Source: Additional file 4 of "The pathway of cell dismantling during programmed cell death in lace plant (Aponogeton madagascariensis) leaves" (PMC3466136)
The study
Lace plant leaves form holes by developmental programmed cell death (PCD) in areoles, the spaces between veins. The authors film living cells in young 'window stage' leaves to follow what happens inside them. Cells near the veins survive and are pink (anthocyanin); early-PCD cells further in are green (chlorophyll); late-PCD cells at the centre are usually nearly colourless.

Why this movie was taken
It is one of the live-cell movies of leaf tissue. Which one is uncertain: the S4 caption describes CMXRos, a red dye for mitochondria with membrane potential, but the first and last frames look like transmitted light with no obvious red fluorescence. It may instead be one of the short-term unstained movies. Those leaves were mounted between slide and coverslip and watched for 1-6 h, with DIC optics. One panel, no printed clock, labels or scale bar. The S4 caption gives about 10X speed; the short-term movies are about 200X. Real duration is unknown.

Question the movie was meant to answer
How do the contents of these cells move or change over time, if at all, and do neighbouring cells behave alike?

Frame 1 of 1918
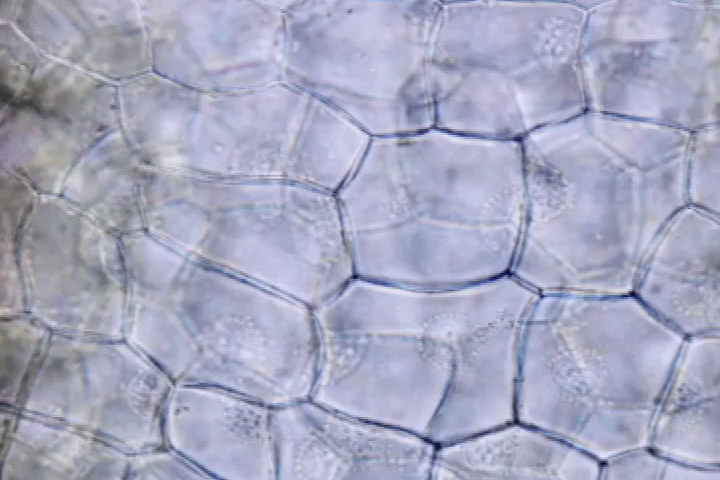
The cells here are thin-walled leaf cells of a lace plant, and they look like cells well into the programmed death that opens holes between the veins. Normally such a cell is mostly vacuole: the tonoplast presses a thin layer of cytoplasm against the wall, and actin-based streaming carries mitochondria and plastids through that layer and along strands crossing to the nucleus. In lace plant PCD, other work describes chloroplast loss, organelles gathering around the nucleus, Brownian motion of vacuolar aggregates, then tonoplast rupture and collapse.

In this frame the cells are nearly colourless, with neither obvious chloroplasts nor anthocyanin, which fits late PCD, although epidermal cells can also be pale. Their walls are intact and meet in tight junctions, with a second cell layer showing faintly beneath. Much of each interior is clear, consistent with a large vacuole, while fine granules gather in rounded clusters, several against a wall. These are probably organelles around nuclei, though vacuolar aggregates are possible. No protoplast has visibly pulled away from its wall, so collapse has not obviously begun. A still cannot separate streaming, Brownian jitter and stillness; the movie should, and will show whether neighbouring cells keep step.

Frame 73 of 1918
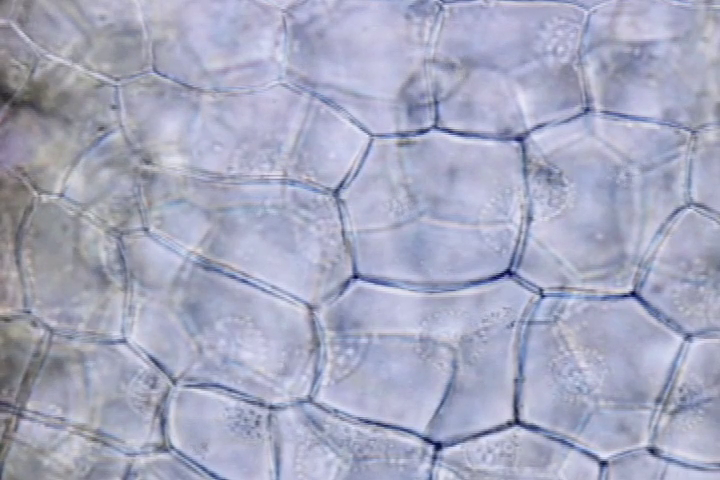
The cells keep their overall organisation while one compact organelle aggregate stirs in many of them. In the central cell a granule cluster above the faint crossing line reshapes and shifts from moment to moment, and similar restless clusters sit in its left and right neighbours, in the cell above its right half, and at the right-hand end of the granule file in the cell below. Each stays in its own small neighbourhood. In late lace plant PCD, comparable aggregates move rapidly and randomly and are thought to lie inside the vacuole (PMC3118178), so Brownian motion in sap is the likelier cause, although slow streaming in thin cytoplasm remains possible.

Lone dark specks also flit through the central cell's clear interior, probably smaller particles loose in its vacuole. By contrast, the granule clusters against the walls, including the round one in the right-hand neighbour of the cell below, keep their shape. The movement therefore belongs to the aggregates, not to whole clusters of organelles. No protoplast has retracted, and nothing shows that a tonoplast has ruptured.

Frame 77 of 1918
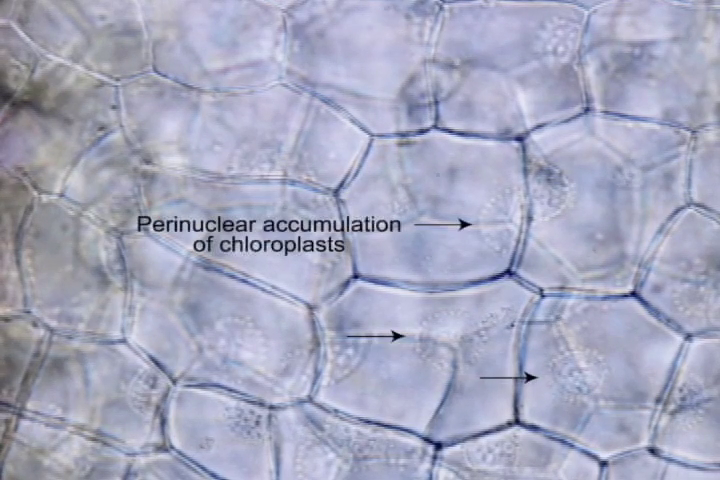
The cells hold their arrangement over these few frames, and the authors' annotation now identifies the granule clusters as chloroplasts gathered around nuclei. That corrects my first note: chloroplasts are present, but so small and pale that they do not look green, consistent with advanced chlorophyll loss. It also favours the perinuclear reading over vacuolar aggregates for the marked clusters, in the large central cell, the cell below it and that cell's right-hand neighbour, though no nuclear outline is clear.

The clusters were already in place, so the movie has not shown chloroplasts arriving. In healthy plant cells, actin helps position plastids through the cortical cytoplasm; here, a changed actin network or loss of cytoplasmic strands may have left them around the nucleus, but that is a guess. Similar clusters in several neighbours suggest a shared stage of PCD, without showing synchronous movement. Walls and clear vacuolar spaces remain unchanged, with no visible collapse.

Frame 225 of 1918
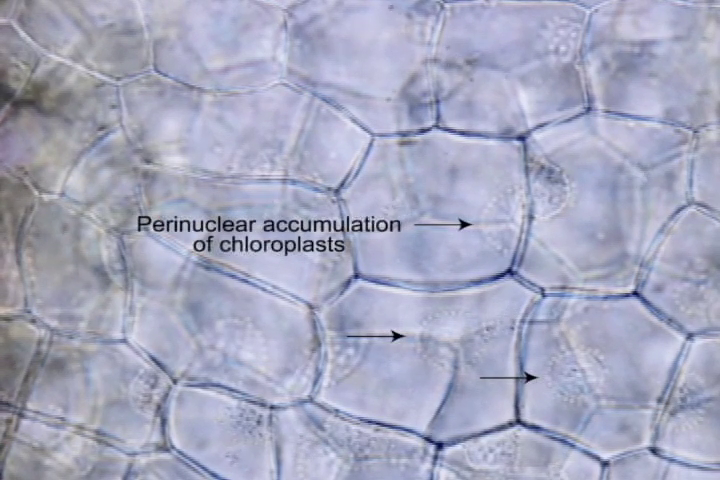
The chloroplasts stay gathered around the probable nuclei while aggregates and smaller particles keep moving nearby. The central cell's aggregate goes on reshaping above the crossing line, and the aggregates of its neighbours stir as well, without leaving their patches. Lone dark specks in the central cell turn up anywhere in its clear interior and vanish again, without a shared direction, as particles loose in vacuolar sap would under Brownian motion. The contrast points to two compartments: specks, and probably aggregates, are free to move, whereas chloroplasts are held in perinuclear cytoplasm by remaining cytoskeleton or by the tonoplast wrapped around it.

The hold looks firm. In the cell below the central one, the granule-ringed body keeps its outline, and so do the clusters on either side of the central cell's right wall. The denser of these appears to belong to the right-hand neighbour, the fainter, arrowed one to the central cell.

Tonoplast rupture would probably displace the clusters abruptly. None does so, and no protoplast retracts, so these cells appear to be holding at a pre-collapse stage.

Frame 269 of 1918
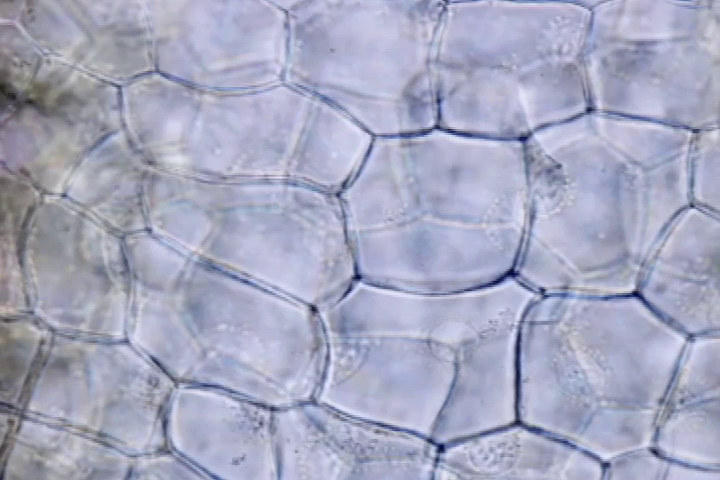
The chloroplasts mostly stay in their perinuclear groups, and the cells still look pre-collapse. In the cell below the central one, a smooth, rounded body now stands out where the arrowed group lay, with granules trailing from it toward the right wall. It is probably the nucleus, and another rounded outline ringed by granules shows in the cell beneath. Both strengthen the perinuclear reading, though a vesicle or small vacuole could look similar.

These views emerge abruptly at the end of a steady interval, when walls across the whole field shift and sharpen in one step, so a break in recording or a refocus probably exposed a different depth. The thinning of the faint cluster in the cell to the lower left of the central one therefore cannot be read as chloroplast loss or dispersal.

Until that break, aggregates keep stirring in the central cell, in its neighbours and at the end of the granule file in the cell below. Specks still shift in the vacuolar spaces, while no protoplast retracts.

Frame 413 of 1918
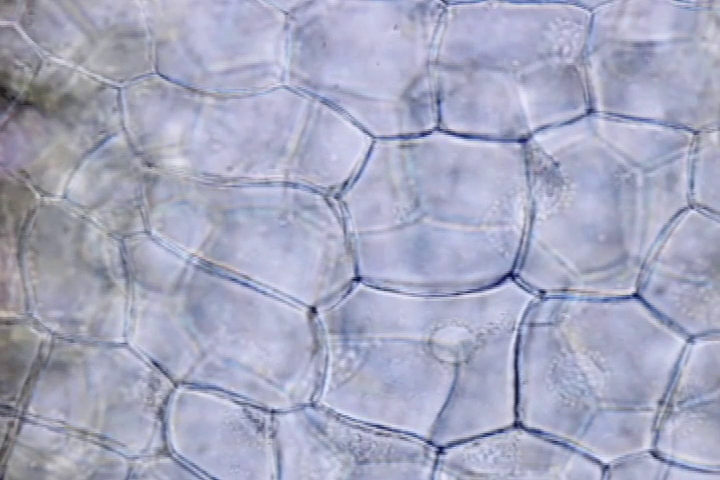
The central cell and most of its neighbours still stir their aggregates, but the cell below now lies still. The granules at the right-hand end of its file, which moved until the break in recording, stay fixed beside the rounded body throughout this interval. That cell may therefore be further along in PCD, its aggregate stuck to a strand or to the thin cytoplasm over a deeper wall; the changed depth of focus might also hide what still moves. Both the body and the file lie where deeper walls meet, so an intercellular space remains an alternative to a nucleus.

In the central cell the aggregate reshapes continually above the crossing line without moving off, and a lone speck changes position without a steady course, then is no longer seen. In the right-hand neighbour of the cell below, the chloroplast group ends broader and rounder, which a small focus shift could also produce. No protoplast retracts, and walls and vacuolar spaces keep their arrangement, so the tonoplast's partition seems to persist.

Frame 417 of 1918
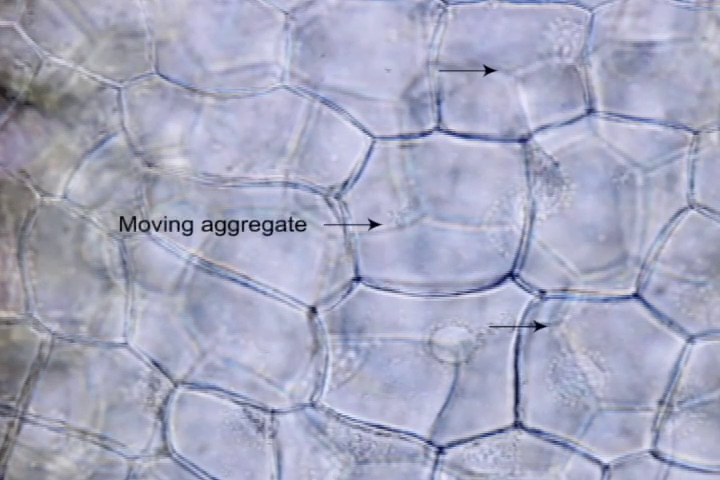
The cells' organisation does not change over these few frames, but the authors now mark moving aggregates in three neighbours: the central cell, the cell above its right half, and the right-hand neighbour of the cell below. These are the same restless clusters that have stirred since the start, distinct from the chloroplasts held around the probable nuclei. The label does not settle the compartment or the mechanism.

All three arrows end near faint lines that could be deeper walls or cytoplasmic strands, so travel in thin cytoplasm is possible. Earlier work on this plant, however, never saw such aggregates move along transvacuolar strands and suggested that they lie in the vacuole, jostled by Brownian motion (PMC3118178). Directed runs along a strand would argue for actin and myosin; wandering with no memory of direction would argue for Brownian motion. One short step cannot tell.

Aggregates in several neighbours suggest a shared stage, not synchrony. No protoplast has retracted.

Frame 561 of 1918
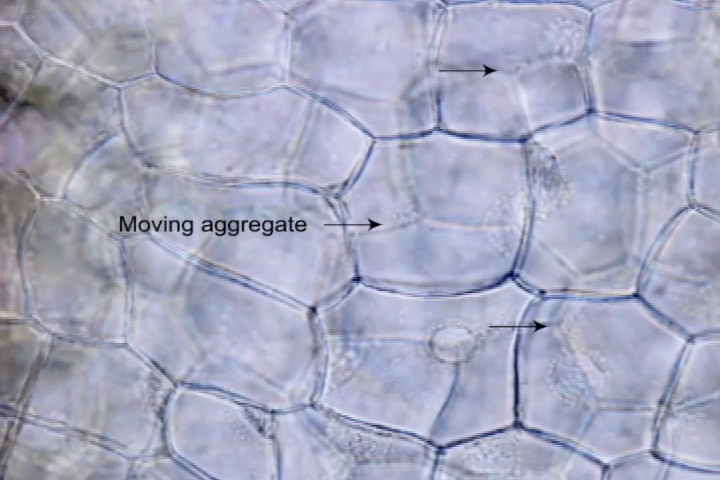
The marked aggregates wander while the chloroplasts around the probable nuclei stay put. In the central cell the aggregate loosens, compacts and shifts just above the crossing line, and its successive steps show no lasting direction, as expected of Brownian motion in a confined space. In the cell above, granules string out along the faint line toward the perinuclear chloroplasts, then come back toward the arrow. One out-and-back trip looks guided, but random drift beside a wall would do the same, so actin-based transport is not shown here.

If the aggregates are vacuolar, as suggested for late lace plant PCD (PMC3118178), their freedom to jostle implies thin sap and, probably, an intact tonoplast around it. It says nothing about ATP.

Neighbours share the behaviour without moving together. The right-hand neighbour's aggregate shifts from one side of its far deeper wall onto the wall itself, keeping close to that corner, while the file in the cell below remains still. No protoplast retracts.

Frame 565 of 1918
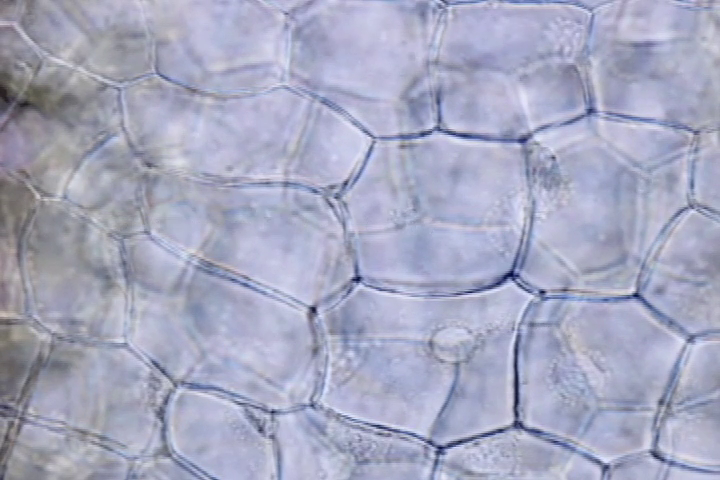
The cells hold their arrangement over these few frames, and only the authors' markers disappear. The aggregates have not stopped: in the central cell the granules beside the faint line are already grouped a little differently, and the cell above shows a similar small change. Movement visible over so short a step fits continual jostling of light, loosely packed material, but one step cannot separate Brownian motion from transport. The perinuclear chloroplasts hold their positions.

In the cell below the central one, the granule file from the probable nucleus to the right wall is now unobstructed and unchanged, consistent with material lodged along a strand or deeper wall. The central cell's left-hand neighbour, freed of the label, shows faint granules near a deeper wall and no sharp perinuclear cluster. Its nucleus may lie out of focus, so this does not establish a different stage of PCD. No protoplast has retracted.

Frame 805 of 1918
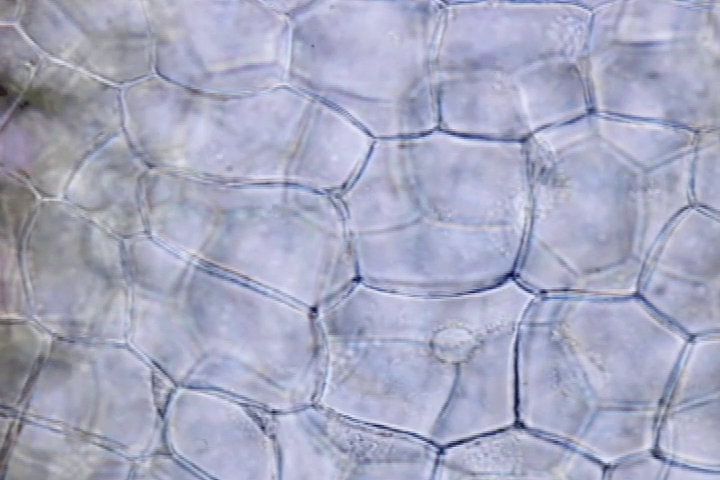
The aggregates go on wandering in most cells, but one of them comes to rest. In the right-hand neighbour of the cell below, the aggregate tumbles freely near the end of a deeper wall, settles against that wall and then stops abruptly, about three quarters of the way through the interval. The cell's walls do not move and no membrane retracts, so the aggregate probably stuck to the tonoplast or to cytoplasm rather than being arrested by collapse. The rounded chloroplast group nearby thins over the same period, leaving mainly a narrow file; it probably shifted or left the focal plane, and chloroplast breakdown is not shown.

In the central cell the aggregate jostles in place for most of the interval, then crosses the junction of the deeper walls as a unit and ends on its right side, nearer the perinuclear chloroplasts. Its steps keep no direction, so free drift explains this as well as transport would. The right-hand neighbour's aggregate hovers at its far deeper wall throughout. The probable nucleus in the cell below and its file stay fixed, so neighbours are not in step. No protoplast retracts.

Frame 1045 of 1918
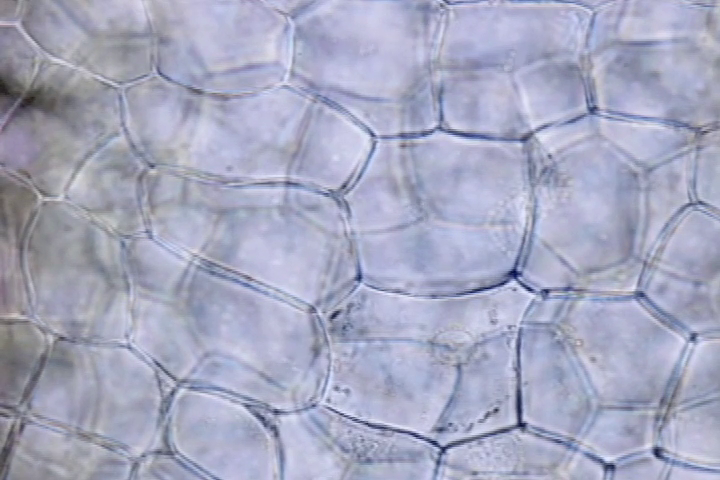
The cell below the central one has probably collapsed while its neighbours hold. Within about 35 frames early in the interval, every wall of this one cell shifts slightly, as when turgor is lost, and dark granules appear at its corners. In the lower right corner they first lie close to the walls, then draw away from the corner together and straighten into a slanting row. A membrane peeling off the wall with organelles along its edge would do this, probably the plasma membrane, though a slack tonoplast could look similar. By mid-interval the row stands still.

The probable nucleus stays in place but its round outline flattens and loses crispness, consistent with a nucleus deflating or pressed flat once its cytoplasm gives way. Granules confined to this cell, and walls moving only around it, rule out a general focus shift as the cause.

The central cell keeps its perinuclear cluster. Its aggregate lingers to the right of the deeper junction, then drifts back to the left side: a slow excursion with no net advance. These neighbours are clearly out of step, despite their shared pale appearance.

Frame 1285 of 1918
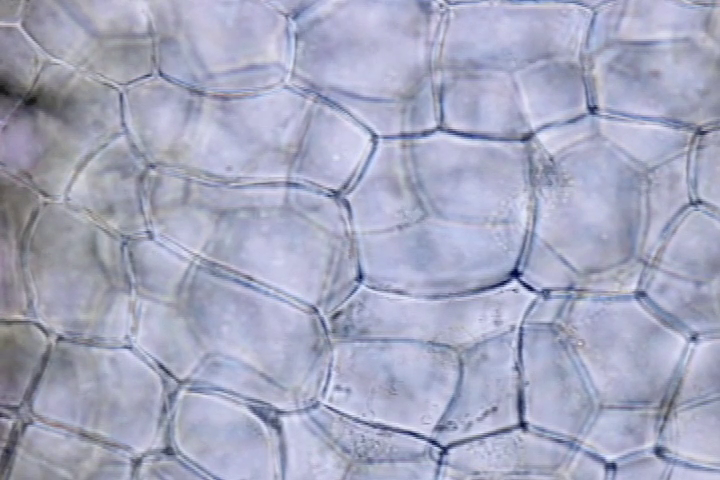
The cell below the central one gradually loses its probable nucleus, while the debris around its edges stays put. The rounded body, already flattened, fades little by little through the interval until only a faint granular trace remains above the deeper wall. Slow loss in the collapsed cell, with the deeper walls meeting ever more clearly beneath it, suggests a nucleus flattening or degrading after its cytoplasm gave way, although sinking out of the focal plane could contribute. A thin, wavy line also becomes visible near the lower left corner, probably slack membrane.

The dark granules in the corners and the slanting row barely move, as expected of material stuck to a collapsed membrane. Collapse there has run its course rather than stalled partway.

The central cell's aggregate still jostles at the crossing line. Its perinuclear chloroplasts and those of its right-hand neighbour remain in place, though the former look fainter, so the neighbours are still out of step.

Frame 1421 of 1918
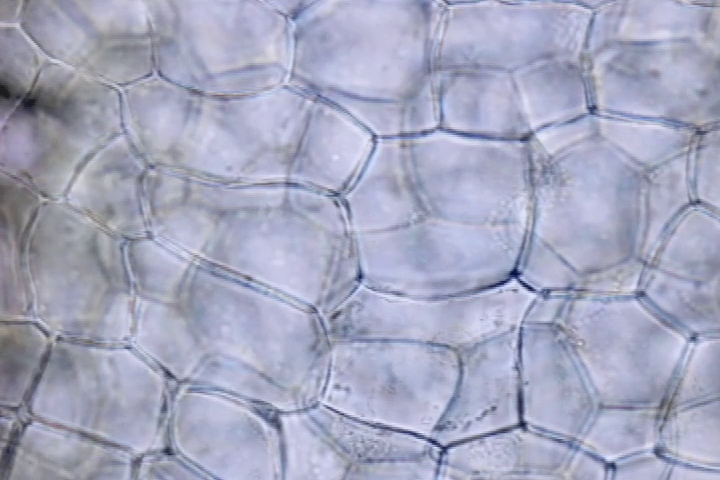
The central cell's aggregate still moves, while its right-hand neighbour's comes to rest. In the central cell the granules loosen, compact onto the crossing line, spread again and end as a small group near the junction of the deeper walls. They keep to this one neighbourhood with no net advance and no steady direction, which fits Brownian jostling of an aggregate confined near the junction or loosely tethered there. The perinuclear chloroplasts beside it hold their place.

In the right-hand neighbour, the aggregate that has hovered at the far deeper wall since the start stops about a quarter of the way through and does not stir again. That cell's walls stay unchanged, so it has not visibly collapsed; the aggregate has probably lodged against a membrane or wall.

The aggregate in the cell above the central one's right half keeps moving, so neighbours stop at different times. In the cell below, the corner debris and slanting row remain fixed and the rounded body has not returned, as expected after collapse.

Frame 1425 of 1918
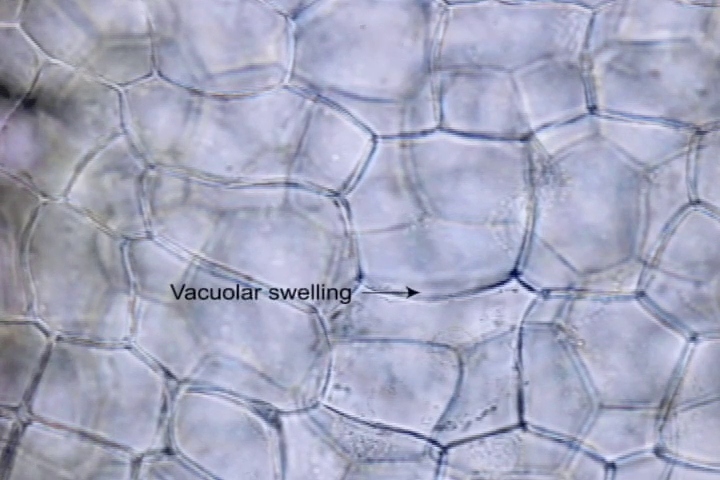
The cells do not visibly change over these few frames, but the authors' new label, "Vacuolar swelling", points to the wall between the central cell and the cell below. The wall bows toward the lower cell in both views, so no swelling is seen happening in this step, and the arrow does not settle which vacuole is meant.

The central cell's vacuole is the likelier one. The lower cell has shifted walls, peeled-away debris and a faded nucleus, all signs of lost turgor, and a collapsed cell cannot inflate its vacuole. An intact neighbour above would press the shared wall into that slack space, with or without taking up extra water, though the wall's grown shape could account for part of the curve. If the central vacuole does swell, its tonoplast should press the remaining cytoplasm, including the perinuclear chloroplasts on the right wall, into a thinner layer. For now those chloroplasts, the aggregate and the slanting row below keep their places.

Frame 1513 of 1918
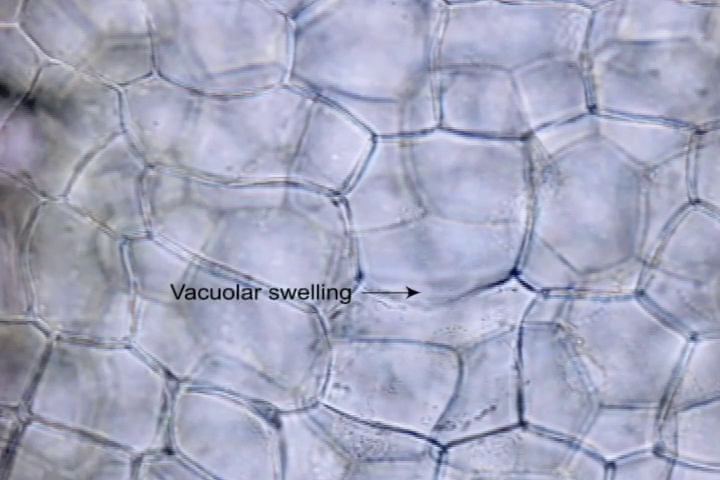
The central cell presses its lower wall into the cell below, which suggests a growing pressure difference across it. The middle of the wall starts as a shallow curve and is pushed outward by roughly 5% of the cell's width, mostly in the second half of the interval, while its corners stay anchored. The moving stretch blurs as it tilts out of the focal plane, whereas surrounding walls stay sharp. This favours the central cell's vacuole as the swelling one, still osmotically intact and pressing on a neighbour that has lost turgor. Lack of support below could produce the bulge without extra water uptake above, and weakening of the wall could contribute.

The aggregate still jostles at the crossing line, so the sap around it stays fluid. The perinuclear chloroplasts remain on the right wall, though their arc looks fainter by the end. In the right-hand neighbour of the cell below, a granule-ringed, nucleus-like body comes into view beside a deeper wall. The slanting row in the lower cell stays fixed.

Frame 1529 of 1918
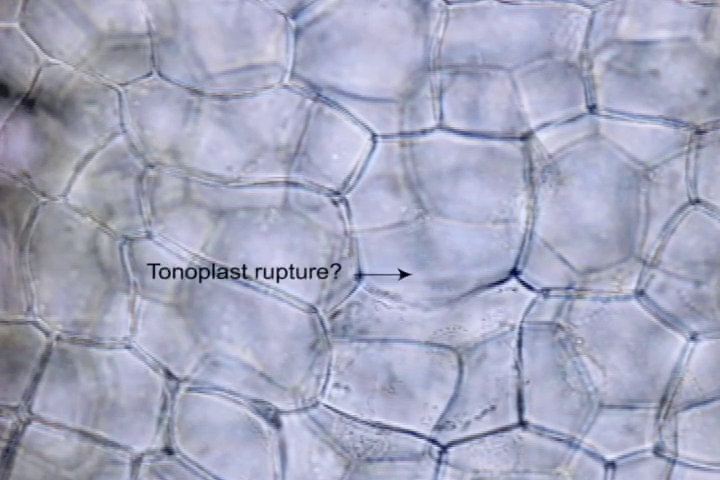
The central cell holds its bulge over these few frames, and the authors now ask "Tonoplast rupture?" with an arrow ending inside it, just above the bowed wall. That supports the view that its vacuole is the one swelling: a tonoplast stretched beyond what its membrane can accommodate would fail, releasing acidic sap and hydrolases into the cytoplasm.

Rupture itself is not shown. The tonoplast cannot be made out, and the aggregate near the crossing line still stirs as a compact group instead of scattering into the clear interior. The arc of perinuclear chloroplasts on the right wall is thinner than before, its lower members fading. A swelling vacuole flattening the nucleus and its chloroplasts against the wall would look like this, but they may simply be leaving focus.

The wall stays sagging, without springing back, so the cell still holds pressure. That is weak evidence about the tonoplast, because an intact plasma membrane could hold some turgor after the tonoplast breaks. The debris in the cell below remains fixed.

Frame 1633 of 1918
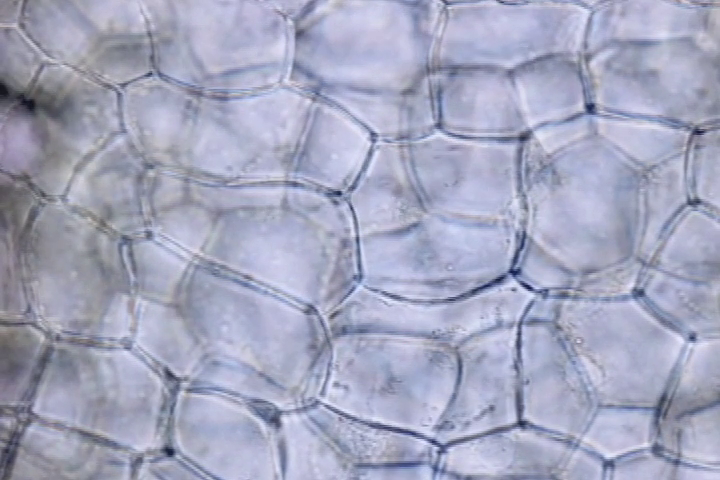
The central cell loses its turgor, the strongest sign yet that its membranes have failed. For rather more than half of the interval the lower wall holds its bulge, while the perinuclear chloroplast arc thins to a remnant and a short dark crease, perhaps a fold of tonoplast, appears near the authors' arrow. Then, within a single step, all the walls of this cell move inward together and the bulge begins to relax, losing about half its depth by the end. Turgid neighbours press inward like this once a cell stops holding osmotic pressure. Walls of the deeper cell beneath shift in the same step, while most other cells do not move, so a general focus change is excluded. Loss of turgor implies a leaky plasma membrane as well as a failed tonoplast.

The aggregate is not arrested at once. It slips across the junction of the deeper walls, stirs there, and near the end spreads into a loose patch to the upper left. Just before this, a curved edge and dark creases appear in the upper part of the cell, the first trace of membrane drawing away from the wall. The partial recoil shows that the wall was stretched elastically, at least in part.

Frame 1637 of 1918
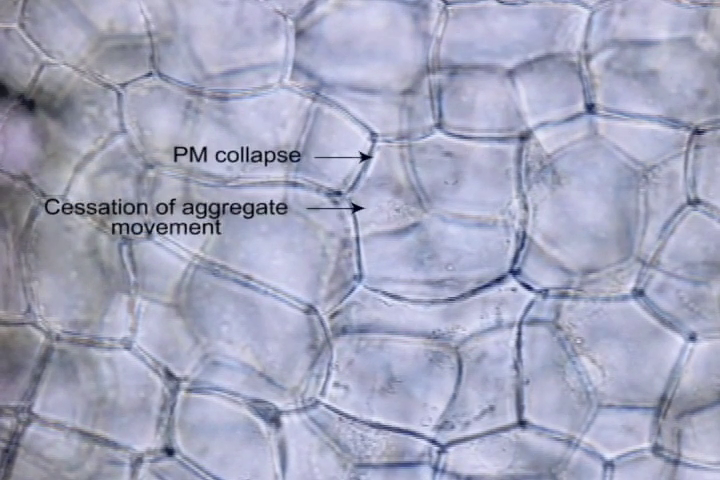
The central cell's contents are still shifting slightly as the authors mark "PM collapse" at its upper left wall and "Cessation of aggregate movement" just inside its left wall. A dark crease near the upper wall darkens and moves deeper, so a slack membrane is visibly drawing in. This agrees with the turgor loss at frame 1633 as a sign that the plasma membrane has failed as well as the tonoplast.

The loose patch of granules still changes a little in this step, so complete rest is not yet shown. Stopping at collapse would not identify what drove the movement. Brownian motion also ends if particles stick to a collapsed membrane or are caught in gelled cytoplasm after the compartments mix, and actin-based transport would stop when ATP is lost. The aggregate's earlier wandering, without lasting direction, favours the Brownian reading. Its spread into a thin patch just as the membrane draws away favours trapping.

